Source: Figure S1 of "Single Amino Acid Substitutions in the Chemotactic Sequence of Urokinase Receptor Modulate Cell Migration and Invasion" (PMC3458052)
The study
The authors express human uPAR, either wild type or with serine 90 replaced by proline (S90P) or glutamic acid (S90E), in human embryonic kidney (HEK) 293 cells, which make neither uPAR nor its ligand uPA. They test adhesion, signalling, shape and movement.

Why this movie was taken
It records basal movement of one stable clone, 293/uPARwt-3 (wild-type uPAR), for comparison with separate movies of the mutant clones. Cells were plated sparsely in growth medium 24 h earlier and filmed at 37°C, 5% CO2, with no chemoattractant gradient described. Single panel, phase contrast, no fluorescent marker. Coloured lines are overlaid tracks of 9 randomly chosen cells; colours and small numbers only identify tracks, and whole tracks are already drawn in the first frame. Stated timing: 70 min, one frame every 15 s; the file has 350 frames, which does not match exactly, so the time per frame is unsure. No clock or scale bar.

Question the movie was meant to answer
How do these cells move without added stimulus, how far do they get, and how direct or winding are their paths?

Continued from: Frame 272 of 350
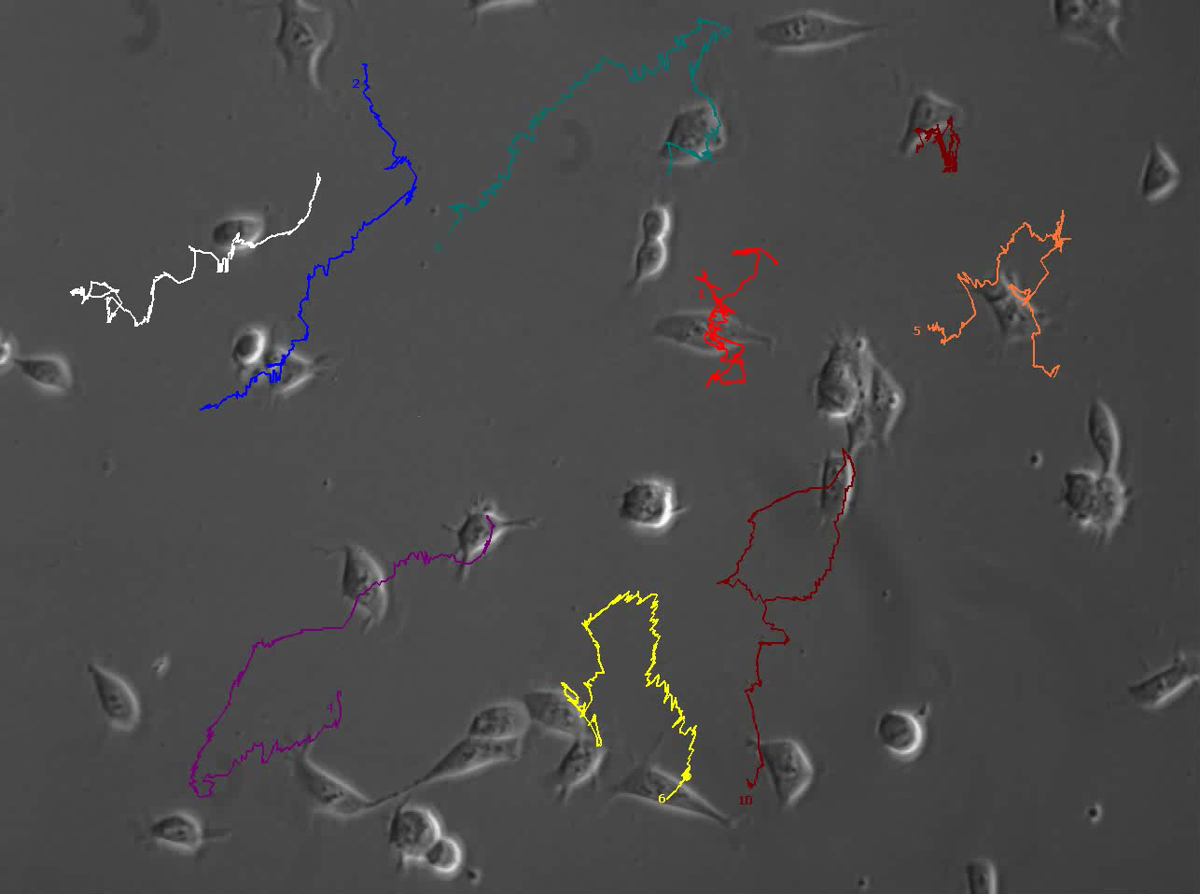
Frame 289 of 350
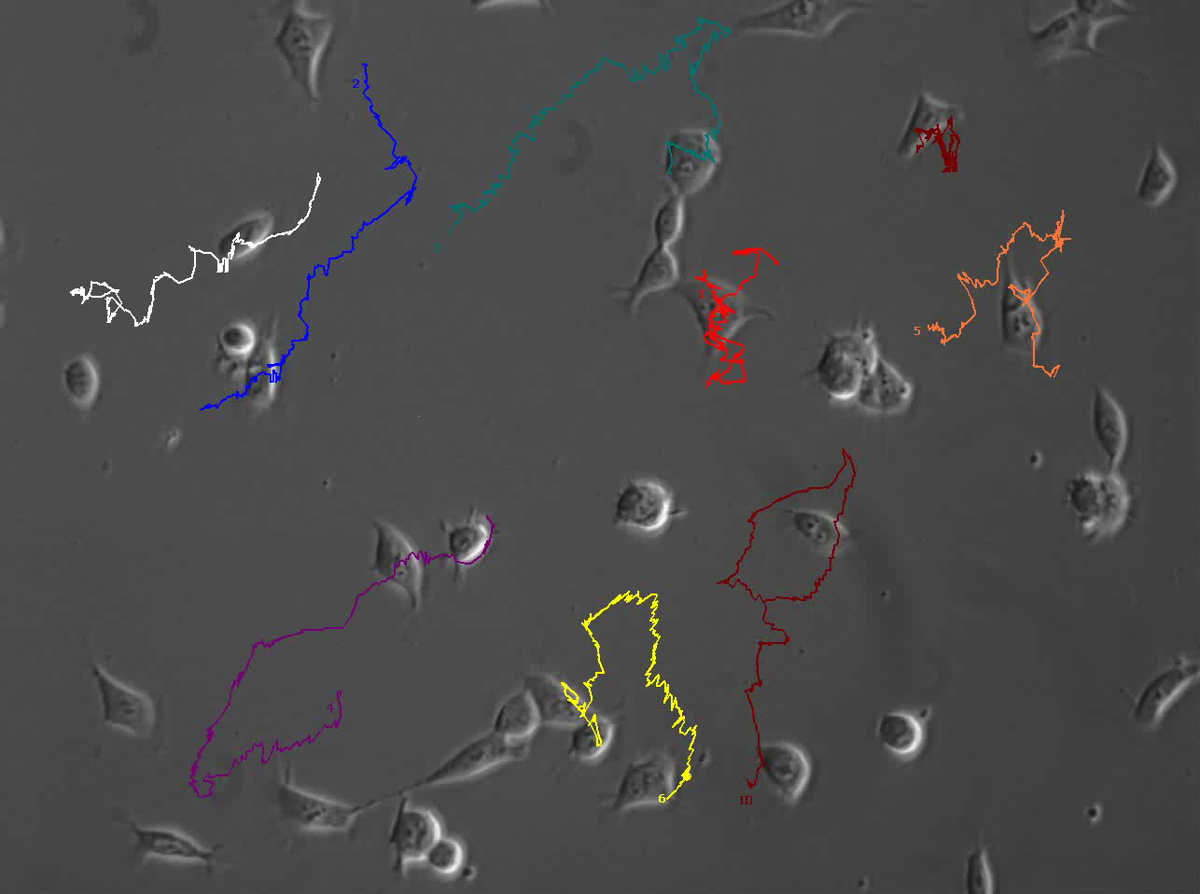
The two recent daughters are now both returning to adhesive life: the upper one, which lagged before, lengthens gradually into a spindle and joins cell 3 above it, which has been moving down toward the pair. The lower one grows forked tips and comes to touch the jagged-track cell, and a narrow waist still connects the sisters. Actin protrusion and rebuilt substrate adhesion probably drive this, while contact above and spreading below may help pull them apart.

Cell 4 keeps advancing as a crescent, closing on the cell ahead, which draws in its spines and rounds. Cell 10 slides free of the broad cell's group, first shortening and then broadening as it moves into open space, so its contact was again brief. The partner it left also pulls in its lower edge.

Release remains faster than travel. The cell beside the left-hand bright one detaches early and recoils into a free oval; the spindle below cell 6 loses its long tail midway and becomes broad and compact. The jagged-track cell reverses that pattern, turning quickly from spindle to many-cornered fan with little net progress, probably from competing protrusions.

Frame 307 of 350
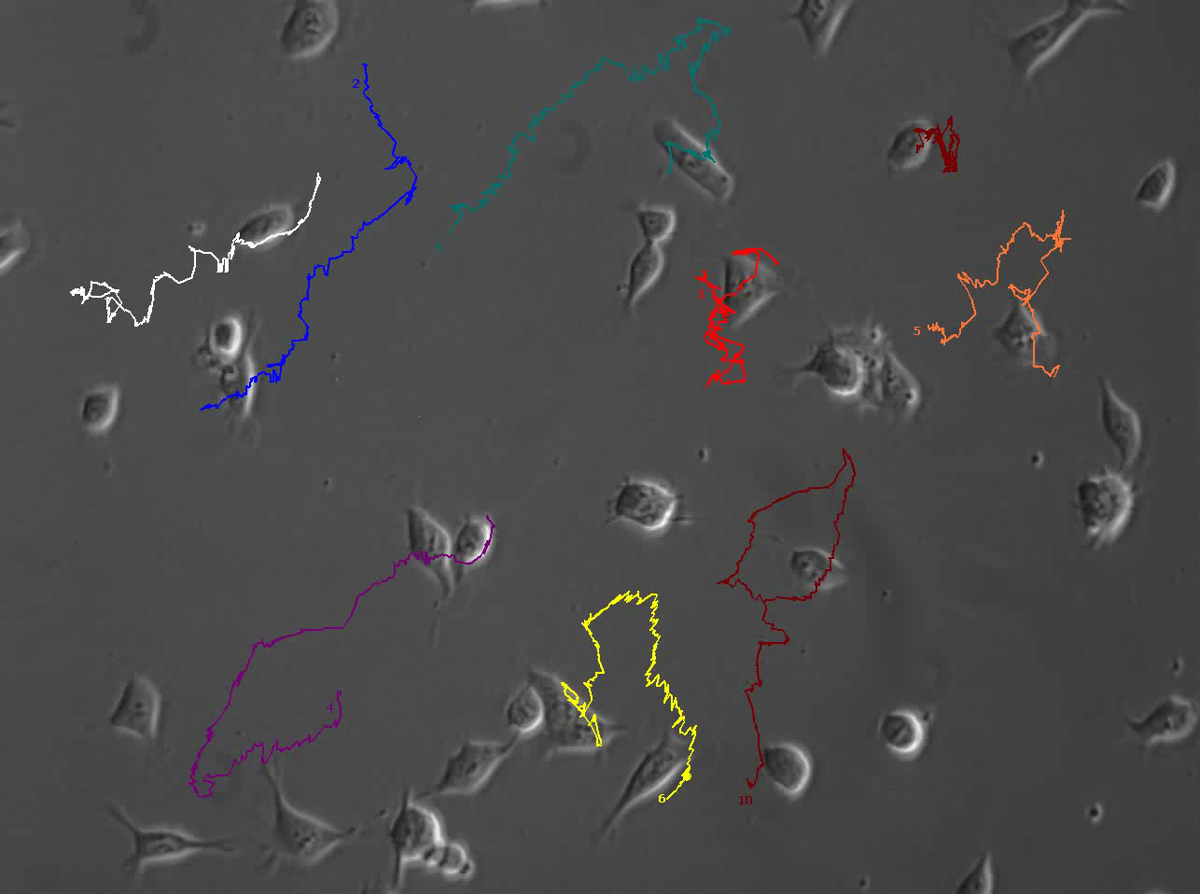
The small round cell at the end of the lower-left pair is dividing: two dark bars, probably its separating chromosome sets, become clear at about frame 297 and draw apart as the cell lengthens, and its outline begins to pinch between them by the end. Its earlier smooth rounding was therefore mitotic.

The two earlier daughters stay joined by a narrow waist even though the upper one loses its contact with cell 3 late in the interval. This weakens my idea that pulling from both ends would separate them. The upper daughter shortens into a compact triangle and the lower exchanges its forked tips for a smoother spindle, so early post-mitotic adhesion is still unsettled. Cell 3 lengthens into a spindle, probably by renewed protrusion.

The jagged-track cell now turns competing protrusions into travel: it loses its spread corners gradually and advances as a wedge. Cell 4 reaches the cell ahead, still trailing a tail, while cell 10 creeps along its loop. Cell 6 flattens against its neighbours, again showing that contact need not repel.

The long link between the lower-left spindles fails late, near frame 304. One shortens, whereas the other extends a new upward process, consistent with released tension followed by fresh actin protrusion.

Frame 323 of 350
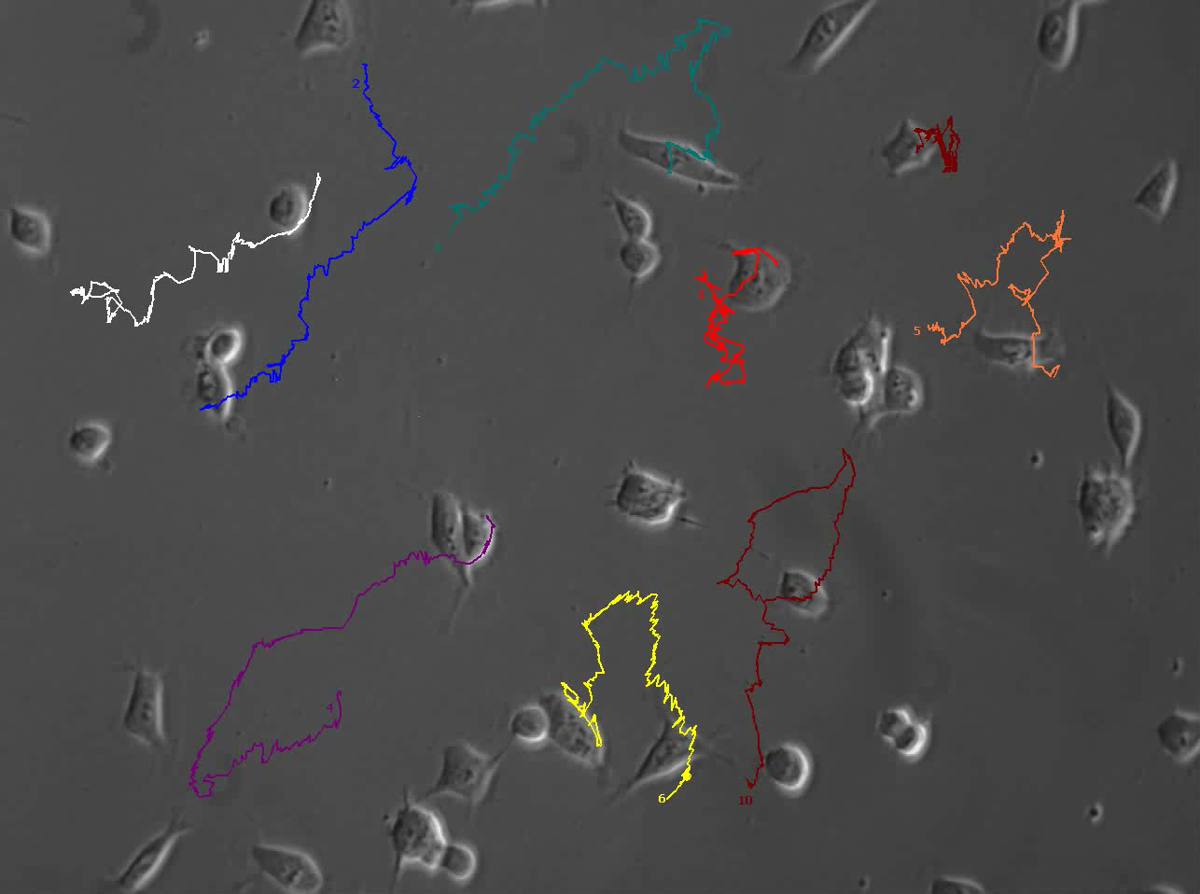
Three rounded cells are in division during this interval. The small cell at lower left finishes pinching early, with its inner part pressed against the neighbour; its outer part pushes out a lobe, probably polar blebbing, then smooths into one round body. The round cell to the right of cell 10's starting point, rounded since about frame 260, parts its dark chromosome band at about 315 and furrows from about 320, leaving two touching spheres. In the broad cell's group, the domed broad cell lengthens, shows two dark masses and begins to notch on one side, so it too is entering cytokinesis. Actomyosin rings probably drive all three. Chromosome parting to clear furrow in about eight frames would be only 2 min at 15 s per frame, so the true interval is probably longer.

Cell 3 extends until its tip appears to touch the jagged-track cell. Their thin link is gone by the end and the jagged-track cell has rounded, suggesting another tensed contact has failed. The earlier daughters stay joined, but the lower one draws back into a ball, so respreading after mitosis is reversible.

Cell 2 pulls in its ragged rear, and the lower-left spindles shorten. Cell 5 instead flattens sideways. Cell 4 stays pressed against its neighbour, an exception to brief contacts.

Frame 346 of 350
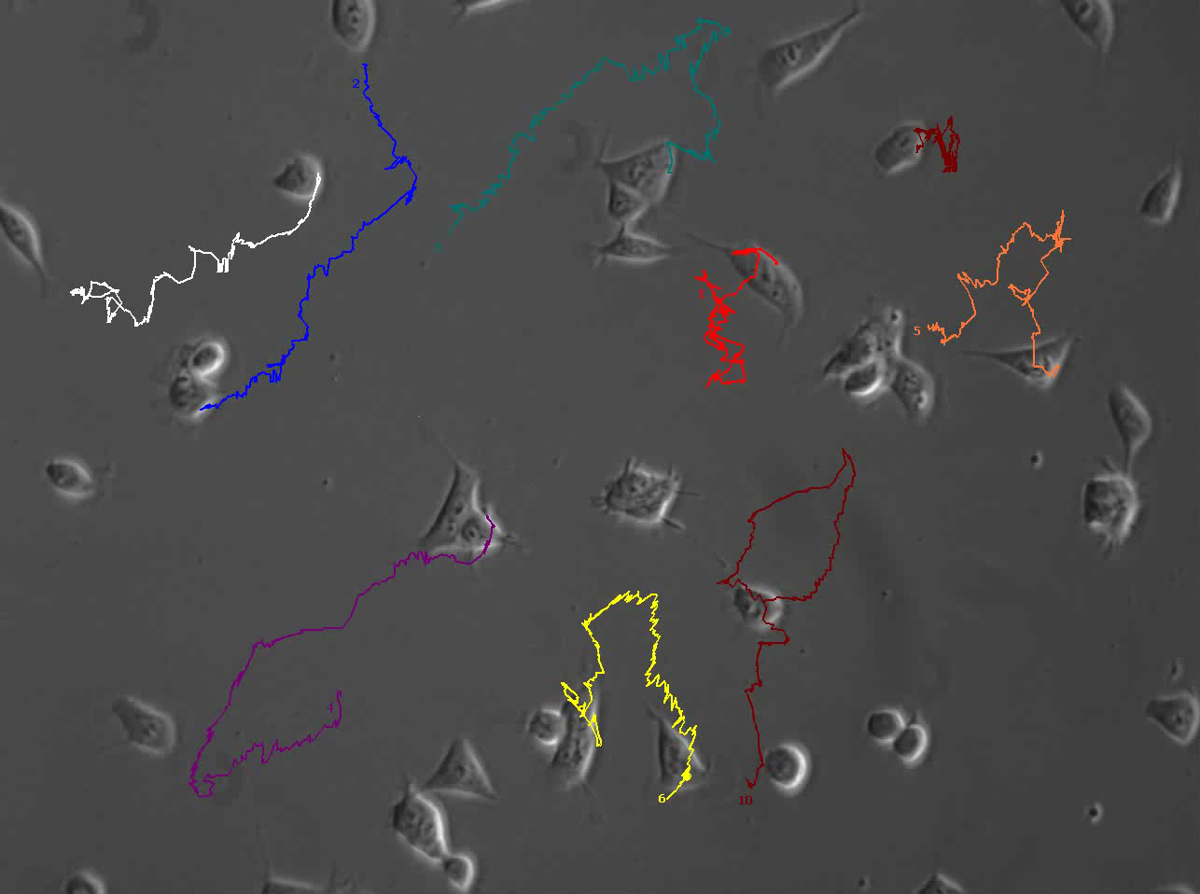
The broad cell divides, and the others still alternate grip and release. Its one-sided notch deepens into a bright furrow by about frame 331, leaving a small, rounded daughter below and a darker one above that stays flattened within the group. A cell that had been widely spread and strand-bearing thus also rounds up to divide. The flat cell at cell 10's starting point has become a smooth sphere and may be preparing to follow.

Cell 10 closes its loop: it flattens sideways, then compacts as it crosses its own earlier path. It lies about three cell lengths from its start after a path nearly four times as long, as expected of crawling without an external cue.

The lower of the earlier daughters turns from a ball into a two-tipped spindle over the middle of the interval, probably through renewed adhesion and actin protrusion. Cell 3 shortens into a triangle and regains contact with the upper daughter, yet the sisters' narrow waist persists. The most recent daughters to the right stay round.

The jagged-track cell respreads into a fan, then narrows with tips at both ends. Cell 5 shifts forward as a triangle with a long trailing tail. Cell 4 stays against its neighbour and itself grows a tall process; its drawn track runs on over the neighbour, so the tracking may have switched cells. The short-track cell barely moves, so motility differs between cells of one clone.

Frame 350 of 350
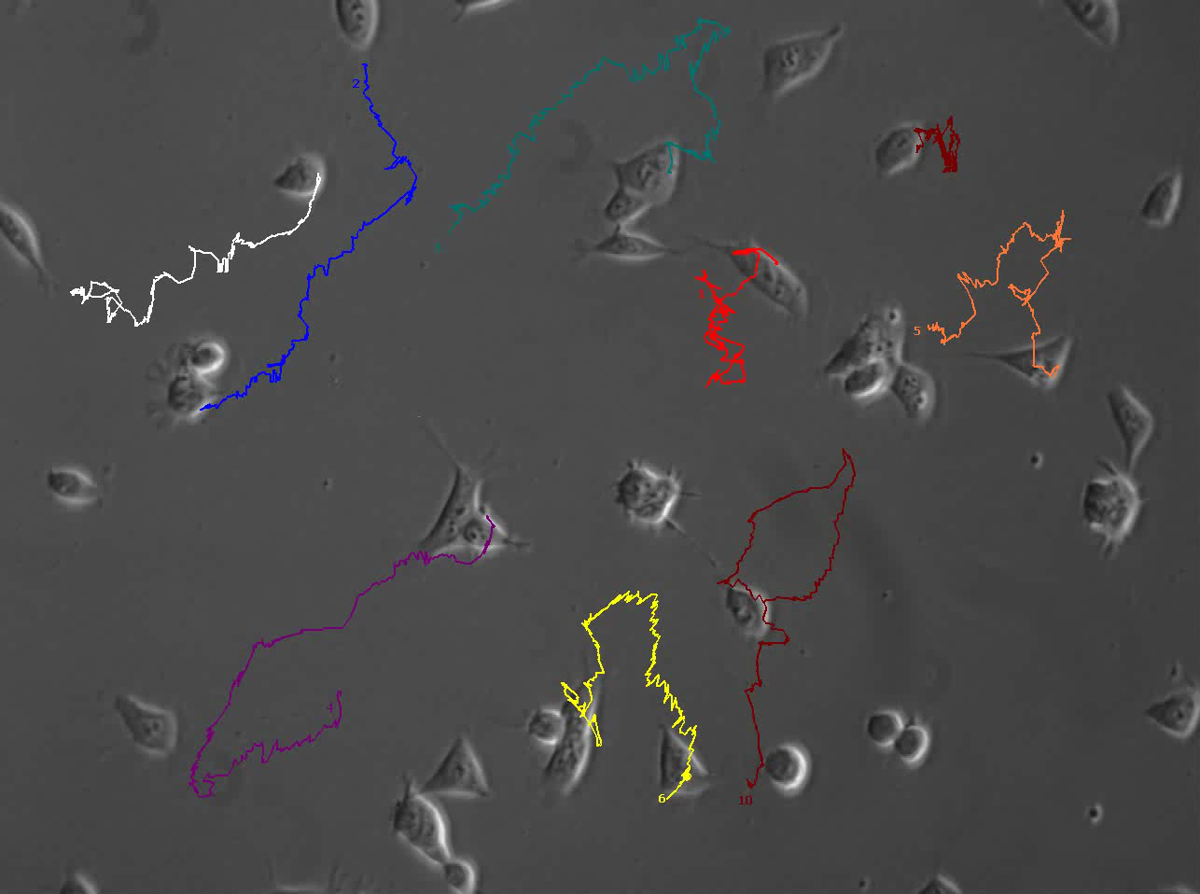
The cells are caught partway through the same grip-and-release cycle, and the clearest event is a fast release by the star-shaped cell, which had stayed near one spot throughout. It keeps its broad, many-cornered shape until the very end, then pulls part of its body in toward a compact ball within one frame, leaving thin spines. These are probably retraction fibres, drawn out as cortical actomyosin tension overcomes adhesion. Even this sedentary cell therefore grips and releases; it lacks travel rather than contractility.

Smaller changes show both halves of the cycle. Cell 3, triangular above the earlier sisters, draws in a side corner and the lower sister lengthens slightly at its tips, while their waist persists, so separation is not seen by the end. Cell 2 roughens with fine projections, either filopodia or retraction fibres, and cell 10 becomes a longer oval. The latest daughters stay rounded.

Wild-type uPAR cells thus move without added stimulus, but variably and on winding paths. Only comparison with the other clones could show what uPAR or serine 90 contributes.

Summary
HEK 293 cells expressing wild-type uPAR crawl by extending a broad front, stretching a tail, then freeing it quickly. Actin protrusion, adhesion to the dish and myosin contraction probably drive these steps, with uPAR binding vitronectin perhaps contributing; no molecule is labelled. Times assume 15 s per frame and are unsure.

By frame 24 (6 min), cells are parting from neighbours and changing shape. From frames 53 to 118 (13–29 min), cells 3, 6 and 10 advance, cells 6 and 10 with clear tail release. Cells then alternate between rounding and respreading. By frame 206 (51 min), the star-shaped cell has lost its strand yet stays put, which weakened my idea that tethering held it. Four cells round up and divide, with furrows near frames 229, 308, 322 and 326: the former teardrop, a small cell at lower left (least certain, because one half lies against a neighbour), the cell right of cell 10's start, and the broad cell. By frame 350 (87 min), cell 10 has closed its loop and cells still alternate between spreading and compaction.

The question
The movie answers partly. Unstimulated cells move with no common heading, by repeated protrusion and release. Traced along the drawn paths, net distance divided by path length is about 0.8 for cell 2, which ends roughly six cell lengths from its start, and 0.7 for the leftmost tracked cell. It is about 0.4 for cells 3 and 5, 0.3 for cells 4 and 10 and the jagged-track cell, and 0.2 for cell 6, which almost doubles back. The short-track cell ends within a cell length of its start. These are approximate, and cell 4's last leg may follow its neighbour.

Absolute speed is uncertain. Cell 3's path is about 18 rounded-cell diameters; if a rounded cell is 15–20 µm, the stated timing gives 3–5 µm/min, which seems fast for HEK cells. With the quick furrows and four divisions, this suggests a longer true interval. What uPAR contributes needs the other clones and uPAR-free cells: in other work, blocking uPAR stopped serum-driven but not basal migration of uPAR-expressing HEK 293 cells (PMC3897705).

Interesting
1. A rounded cell sits still until cell 2 reaches it near frame 118, then travels two to three cell lengths with it, first ahead and later beside it. Cell 2 may carry or push a weakly attached partner. The co-movement is clear; the mechanism is a guess. Membrane labels and traction imaging would show who pulls, and separating the pair would test whether the partner can move alone.

2. The star-shaped and short-track cells stay put after losing contacts (frame 206), while other cells of the same clone travel. The star-shaped cell can still contract abruptly (frame 350), so contractility is not what it lacks. Surface uPAR level, adhesion strength or cell-cycle stage could differ. Staining uPAR and focal adhesions after tracking, with a cell-cycle reporter, would test this.

3. The first sister pair still shares a narrow waist at frame 350, about 120 frames after furrowing, although the lower sister respreads, rounds and spreads again. Abscission may be slow, or the sisters may simply adhere. I am confident they stay joined, not how. Midbody and membrane markers, or photobleaching a cytoplasmic dye in one sister, would distinguish these.

